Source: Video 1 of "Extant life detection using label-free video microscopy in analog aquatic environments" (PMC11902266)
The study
The authors take a field-deployable digital holographic microscope to extreme watery and icy sites and test whether motion, shape and optical properties can be used to recognise living microbes.

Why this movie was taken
It is the in situ recording of seawater from Utqiaġvik, Alaska, a cold site used as an analog for Ocean Worlds. The sample is a natural, mixed one, with no stain and no added stimulus. The grey images are reconstructed from holograms made with 405 nm laser light; whether this is amplitude or phase, and one focal plane or a projection of several, is not stated. In amplitude images, contrast comes from absorption and scattering; chlorophyll absorbs strongly at 405 nm and looks dark, while many minerals look bright. Objects may drift with fluid, sink, float or jiggle by Brownian motion as well as swim. Single panel. The number at top left runs from 0 to 100 and is probably the frame number; no time unit is printed. The microscope records at up to 15 frames per second; the rate for this file is not given separately. Scale bar 50 µm.

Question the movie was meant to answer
What particles are in this seawater, and does any of them move in a way that passive motion does not explain?

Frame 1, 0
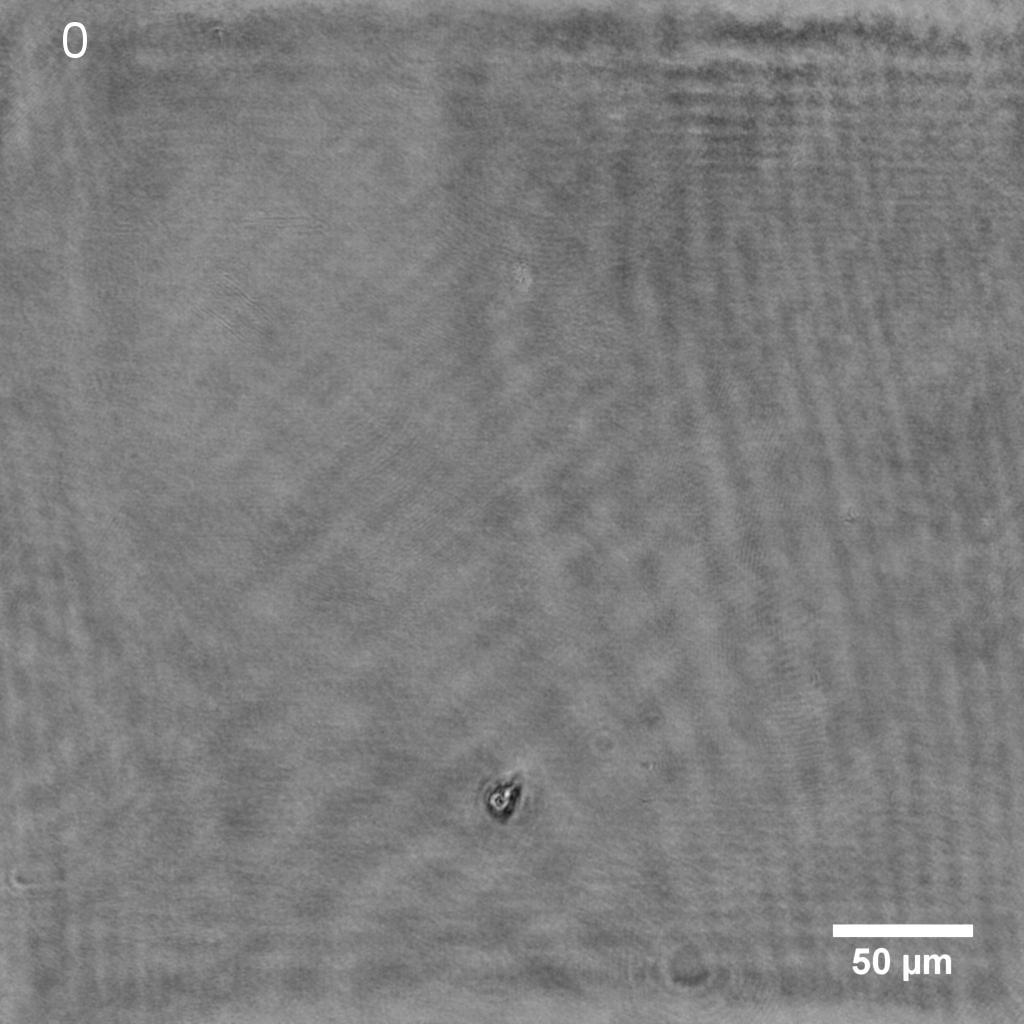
Arctic coastal seawater is a dilute suspension of microbes and non-living matter: bacteria about a micrometre long, larger algae and heterotrophic protists, detritus and mineral grains. At this scale viscosity dominates, so a cell coasts almost nowhere once its flagella or cilia stop. Sustained swimming therefore costs continuous energy, and many protists spend it to find prey, light or nutrients. Passive particles instead follow the flow, sink or float, and jiggle with Brownian motion, which is weak for anything many micrometres across. The recording asks whether any particle here moves independently of its neighbours and of the fluid.

At the start the water is sparse. One particle stands out, roughly 12–17 µm long, tapered at one end, with a dark, uneven body around a bright centre. That size fits a nanoplankton-sized protist, perhaps a flagellate or small dinoflagellate, and if this is an amplitude image the dark material could be pigment. A mineral or detrital grain could look similar, and diffraction can itself brighten the centre. A few much fainter spots and rings may be small or out-of-focus particles. No flagella are resolved, and one frame carries no motion, so nothing can yet be called alive.

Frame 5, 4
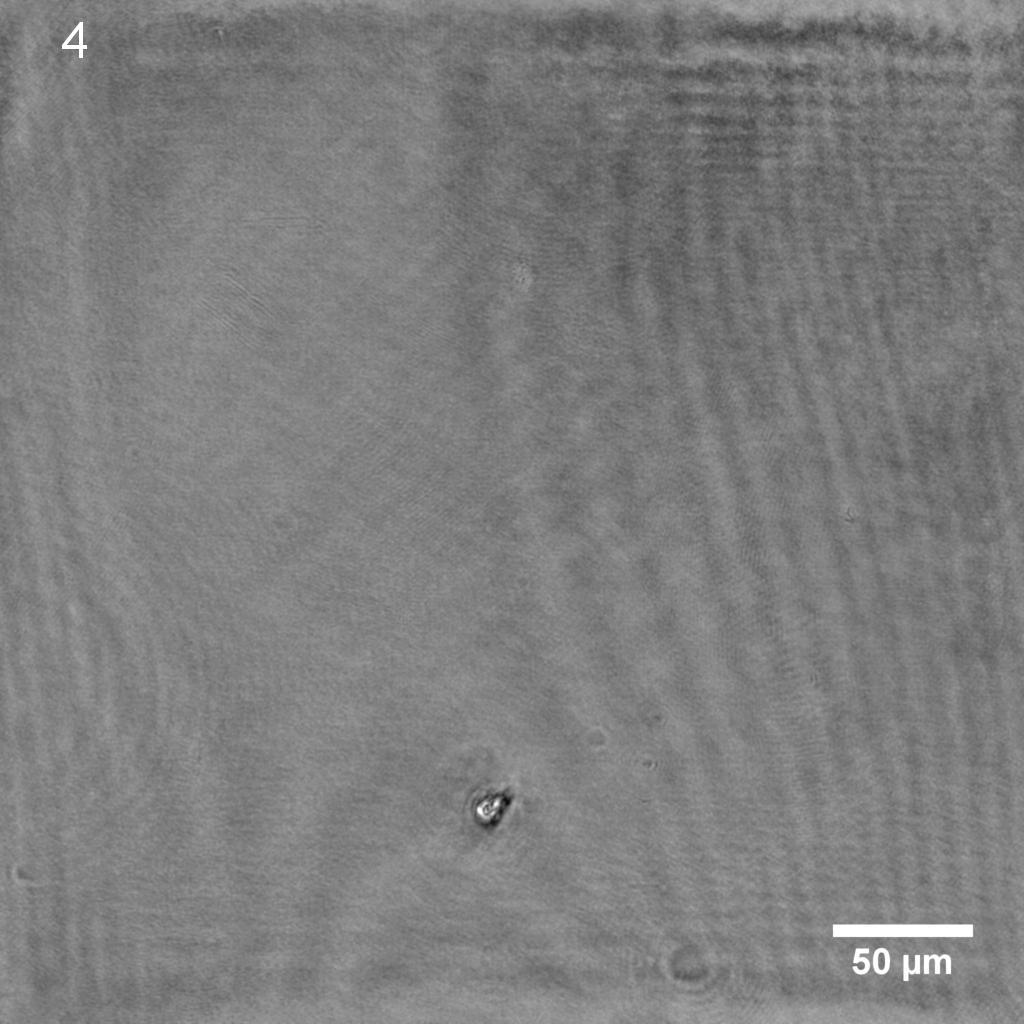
The large particle is now moving and turning, faster than Brownian motion allows for its size. Its centre shifts about 5 µm in four frames, blunt end leading, while the tapered end swings round and the bright interior broadens. If the file runs at 15 frames per second, that is roughly 20 µm/s, a speed many small flagellates reach. Thermal jiggling would move a body this big only about a tenth of a micrometre in that time.

Its neighbours do not share this path. The nearest faint, ringed particle shifts about 3.5 µm and several others only 1–2.5 µm, all with a component opposite to the large particle's, and some marks stay fixed, perhaps on the windows or optics. Uniform flow is therefore a poor explanation. Flagellar propulsion could produce both the movement and the turning, but so could an irregular grain sinking and tumbling, or shear at different depths. Changes of speed or direction would favour a swimmer; so far there is only one short, fairly steady run.

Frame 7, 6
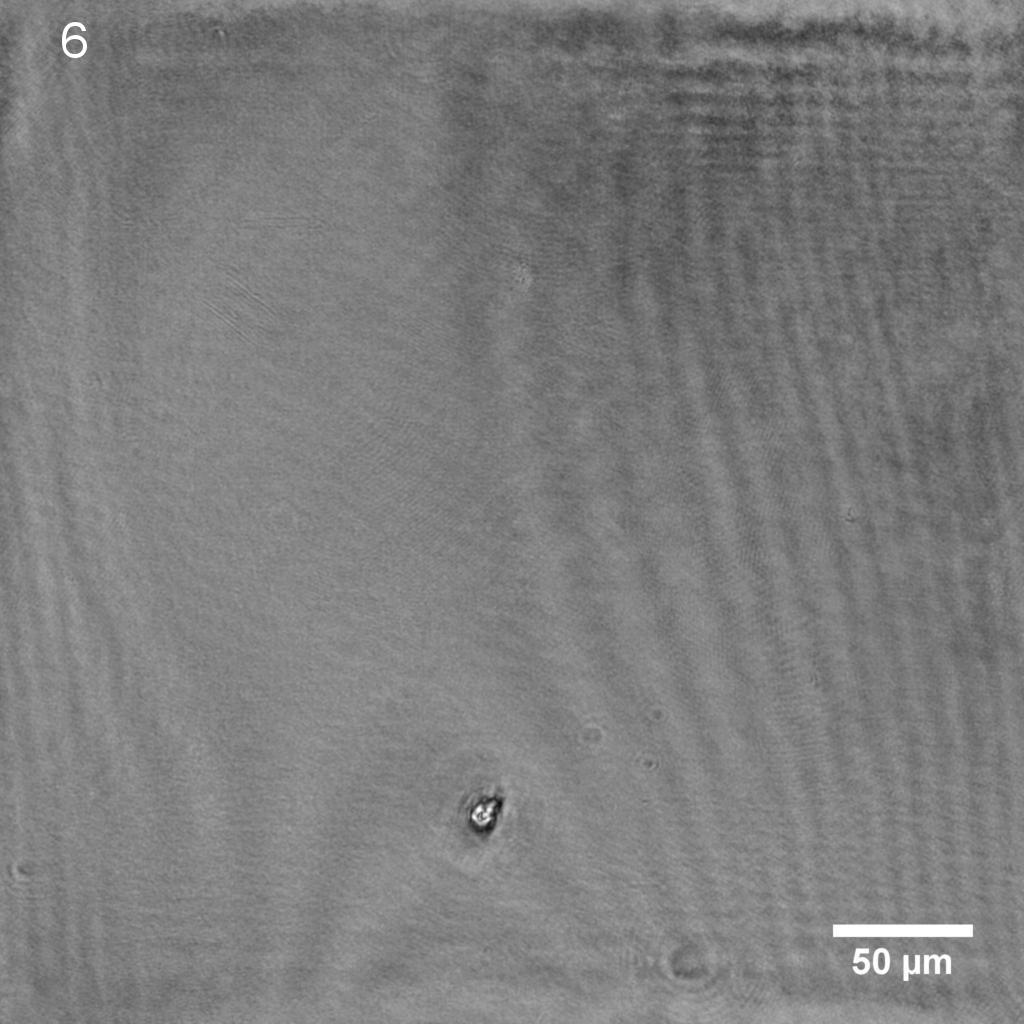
The large particle keeps travelling blunt end first, with no stop or reversal, as a cell driven steadily from one pole would. Its centre shifts about 3–4 µm in two frames, roughly 20–30 µm/s if the rate is 15 frames per second, similar to or slightly faster than before. The tapered end stays behind and the long axis holds its direction to within a few degrees, so the turn seen at clock 4 has paused.

Most faint neighbours move only about 1 µm, opposite to it along one axis and hardly at all sideways. The nearest ringed one moves about 2 µm and does share part of its sideways motion. Common drift is therefore a poor account of the path, though flow at a different depth remains possible.

Sinking also remains possible, although the direction of gravity is not given. A naked cell this size, only slightly denser than seawater, should sink at just a few micrometres per second, so this pace would need a mineral-rich grain. Active flagella would explain it too, but none are resolved and the steady course does not decide between them.

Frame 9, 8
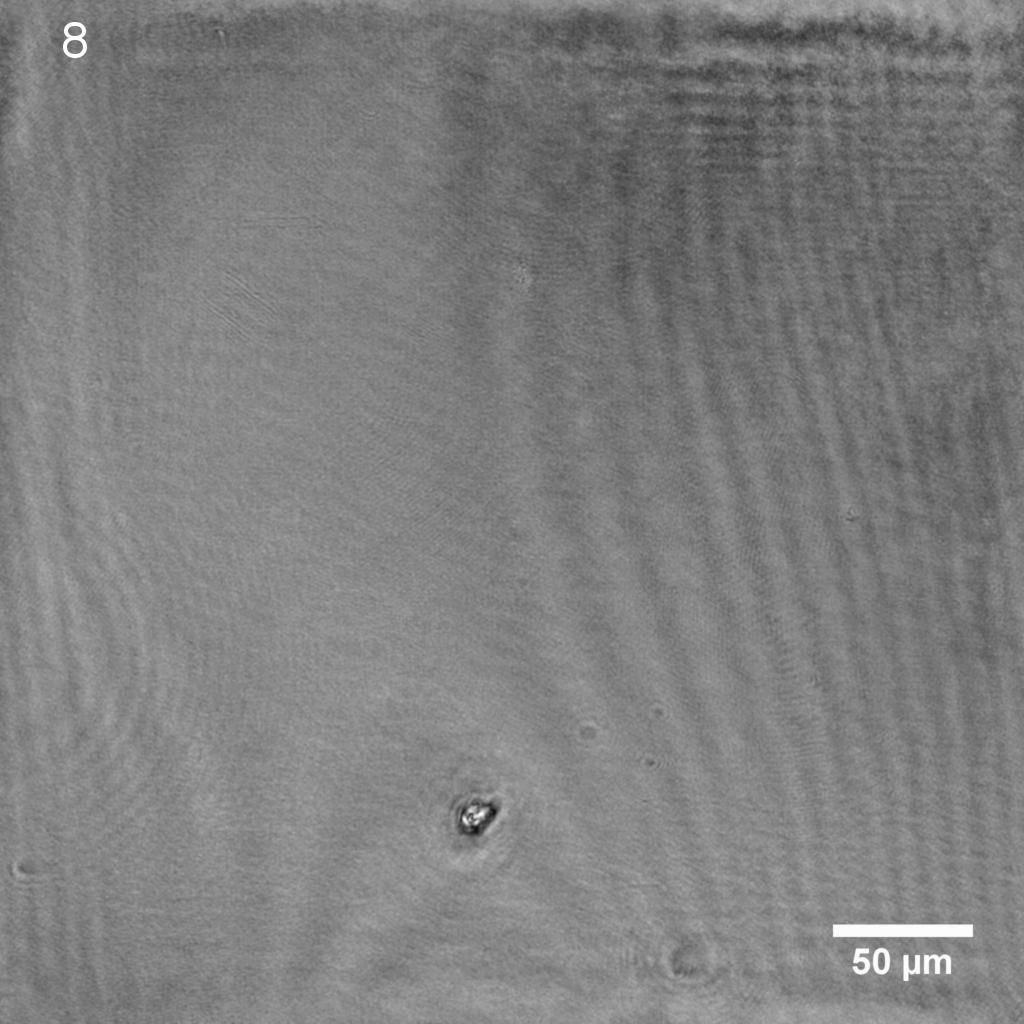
The large particle turns again as it travels, and its path now seems to bend with its body, as a steering flagellate's would. Its centre moves about 3 µm in two frames, much like before, but mostly sideways, with the blunt end still ahead. The long axis swings roughly 20°, in the same sense as at clock 4, and the bright interior changes shape, perhaps because the body is also rolling.

Thermal rotation of a body this size would be less than about a degree in this time if the rate is 15 frames per second. Shear alone would need the water's speed to differ by several tens of micrometres per second across the particle, and the faint neighbours, moving about 2 µm or less, give no sign of that. Shear therefore looks less likely. An asymmetric grain can still rotate and glide sideways as it sinks, so swimming is favoured a little more but not shown. One fainter neighbour darkens, probably by changing depth.

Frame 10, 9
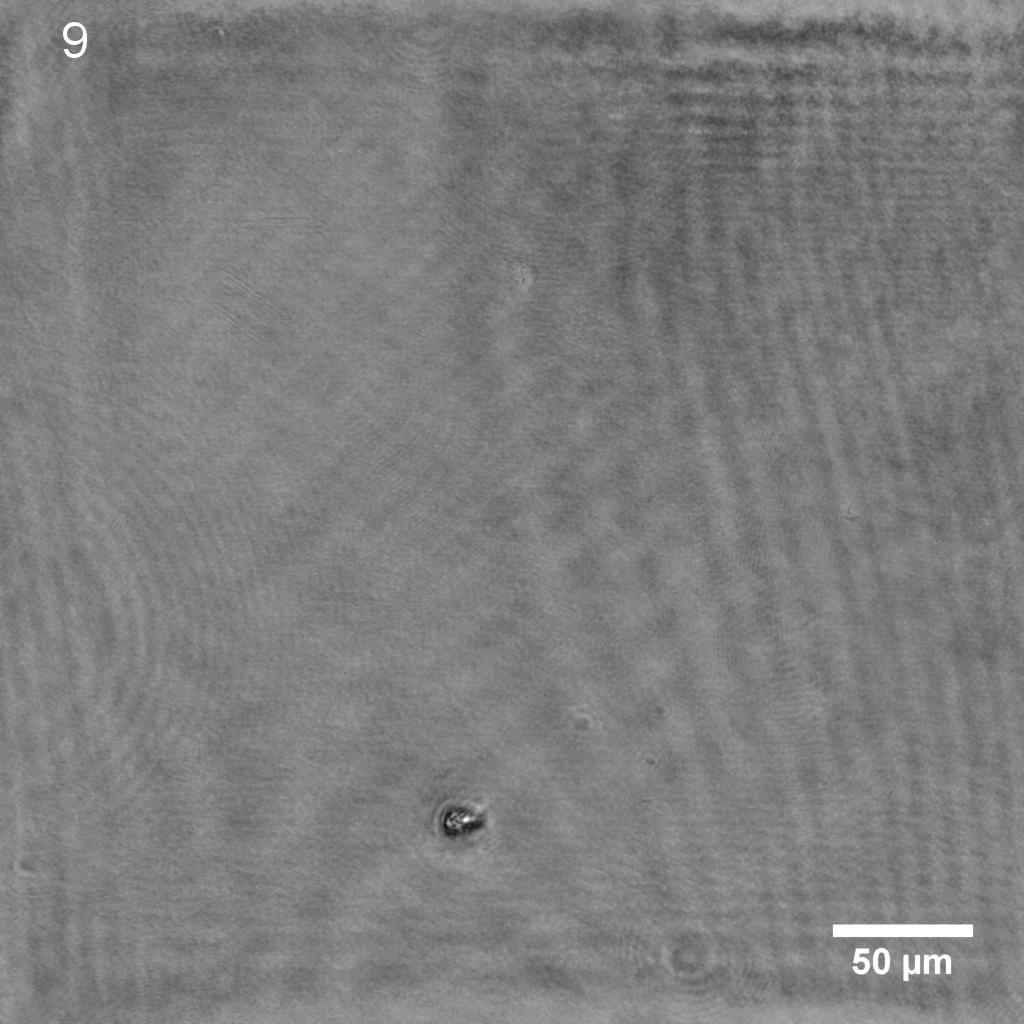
The large particle is keeping its blunt end ahead as it turns, the coupling of heading and body axis expected of a flagellate steering itself. Its long axis swings roughly another 25–30° in the same sense, and its centre moves about 6 µm, now almost along that axis, with the tapered end trailing. The bright interior narrows again, probably because the body rolls or changes depth.

That is more travel in one frame than in the previous two, but it is probably not a burst of swimming. The drifting neighbours together move about three times their usual step, and the large particle about three and a half times its own. A pulse of flow would add the same displacement to all of them rather than multiply each by a similar factor, so this interval most likely spans several missing frames. The turn was then also slower than it looks, and speeds based on 15 frames per second are upper estimates. The neighbours still move with a component opposite to the large particle's, so uniform drift cannot explain its path. Swimming gains some support from the turning path, though a tumbling, gliding grain is not excluded.

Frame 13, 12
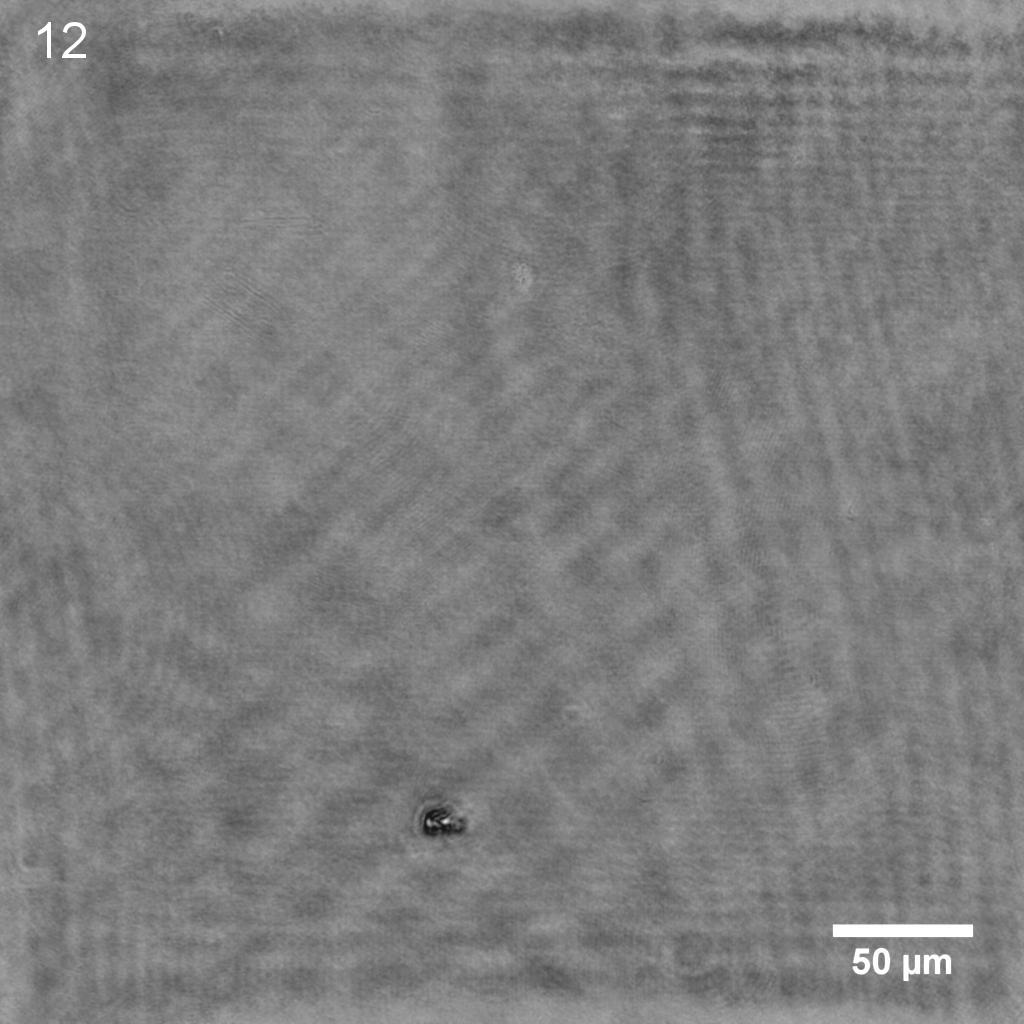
The large particle has straightened its course and still leads with its blunt end, as a protist would if it were holding a heading after a turn. Its centre moves 7–8 µm, almost along its long axis, while the axis rotates only modestly. All of this happens in two intervals, because the image at clock 10 exactly repeats the one at clock 9. The apparent halt there is therefore a recording fault, not a pause in swimming.

The water probably contributes little. Most traceable neighbours drift only about 1–2 µm, with a sideways part opposite to the large particle's. One faint ringed neighbour is the exception: it moves about 4 µm, nearly 3 µm of it in the large particle's direction. That neighbour disagrees with the others, so it may lie in different flow at another depth or move on its own, and it is a poor marker of the local current.

The tapered end now looks more distinct and the bright interior is rearranged, probably by rolling, which a helically swimming flagellate or a tumbling grain could both do. Swimming remains plausible but unproven.

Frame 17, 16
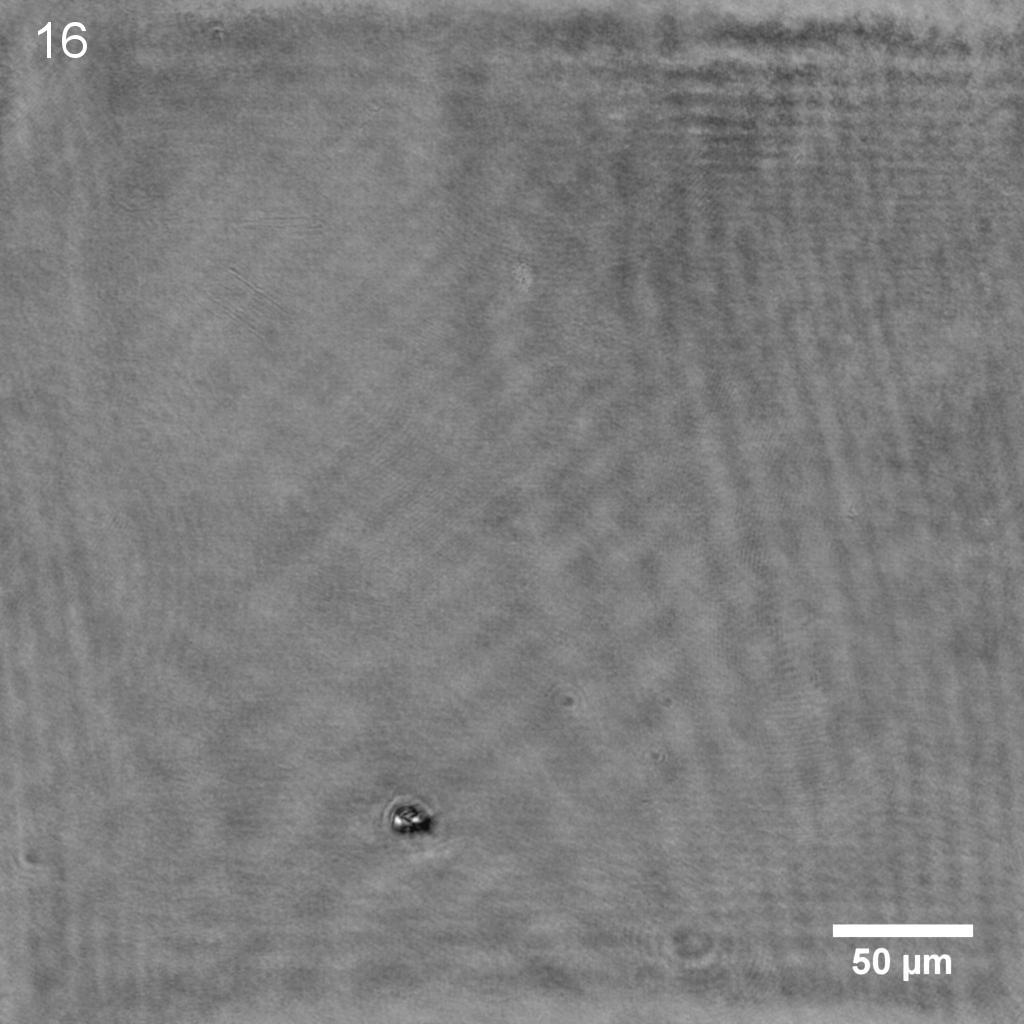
The large particle now makes a nearly straight, steady run with its blunt end still leading, as a flagellate would with its propulsion running evenly after a turn. It covers about 9–10 µm in four frames, in steps of roughly 2–3 µm without a pause. That is about 35–40 µm/s if the rate is 15 frames per second.

Most faint neighbours move only about 1–3 µm, mostly across its course, so drift adds little to its forward travel. The ringed neighbour that disagreed with them at clock 12 again goes its own way, covering about 5 µm. Sinking also fits less well: an irregular grain can glide sideways, but usually at a limited angle to gravity, and the large particle has swung into a markedly different course and then held it.

The tapered end draws in toward the body, probably foreshortened as the body rolls or tilts rather than contracts. Swimming is now the better explanation, although no flagella are resolved.

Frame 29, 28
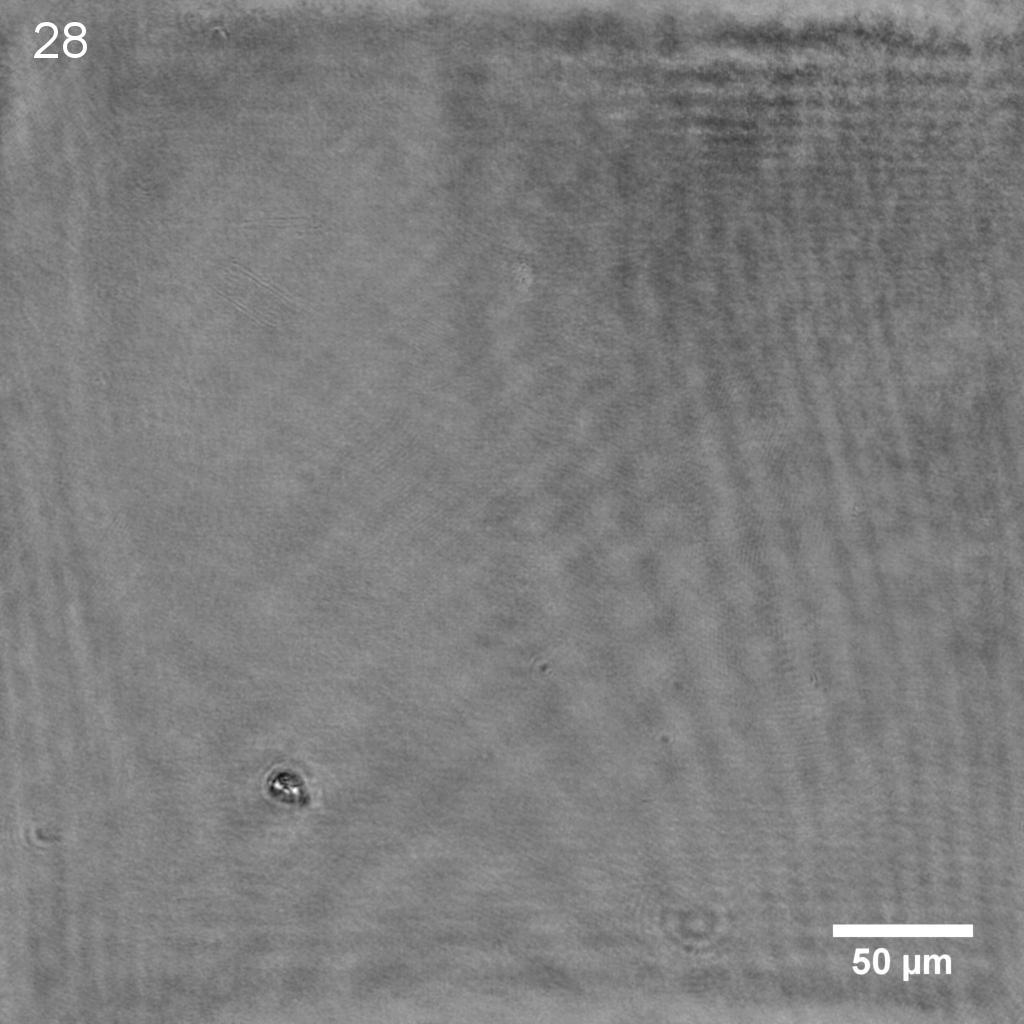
The large particle keeps up its directed run, as a protist does while its flagella work against viscous drag. It travels about 45–48 µm in 12 frames with the tapered end trailing. Two intervals hold unusually large steps, about 10 and 8 µm, and the drifting neighbours make their largest steps in the same two, so frames are probably missing there. The ordinary steps, mostly 2–3 µm, give about 40 µm/s at 15 frames per second. A holographic survey of Greenland sea ice put its faster eukaryotic swimmers near 50 µm/s (PMC4728210).

Sharp drifters move about 7–9 µm together, mainly across the large particle's course and slightly against it. Broad out-of-focus rings instead drift about 5 µm in its sideways direction, so flow does differ with depth, but too weakly to carry it.

Its heading bends with its long axis in the second half of the run, as steering would produce. The faint ringed neighbour also has its own course: it travels against the sharp drifters until about clock 25, comes into sharper focus, then nearly stops. It could be a weak swimmer or a particle passing through differently moving layers. A dense grain could sink this fast, and no flagella are resolved.

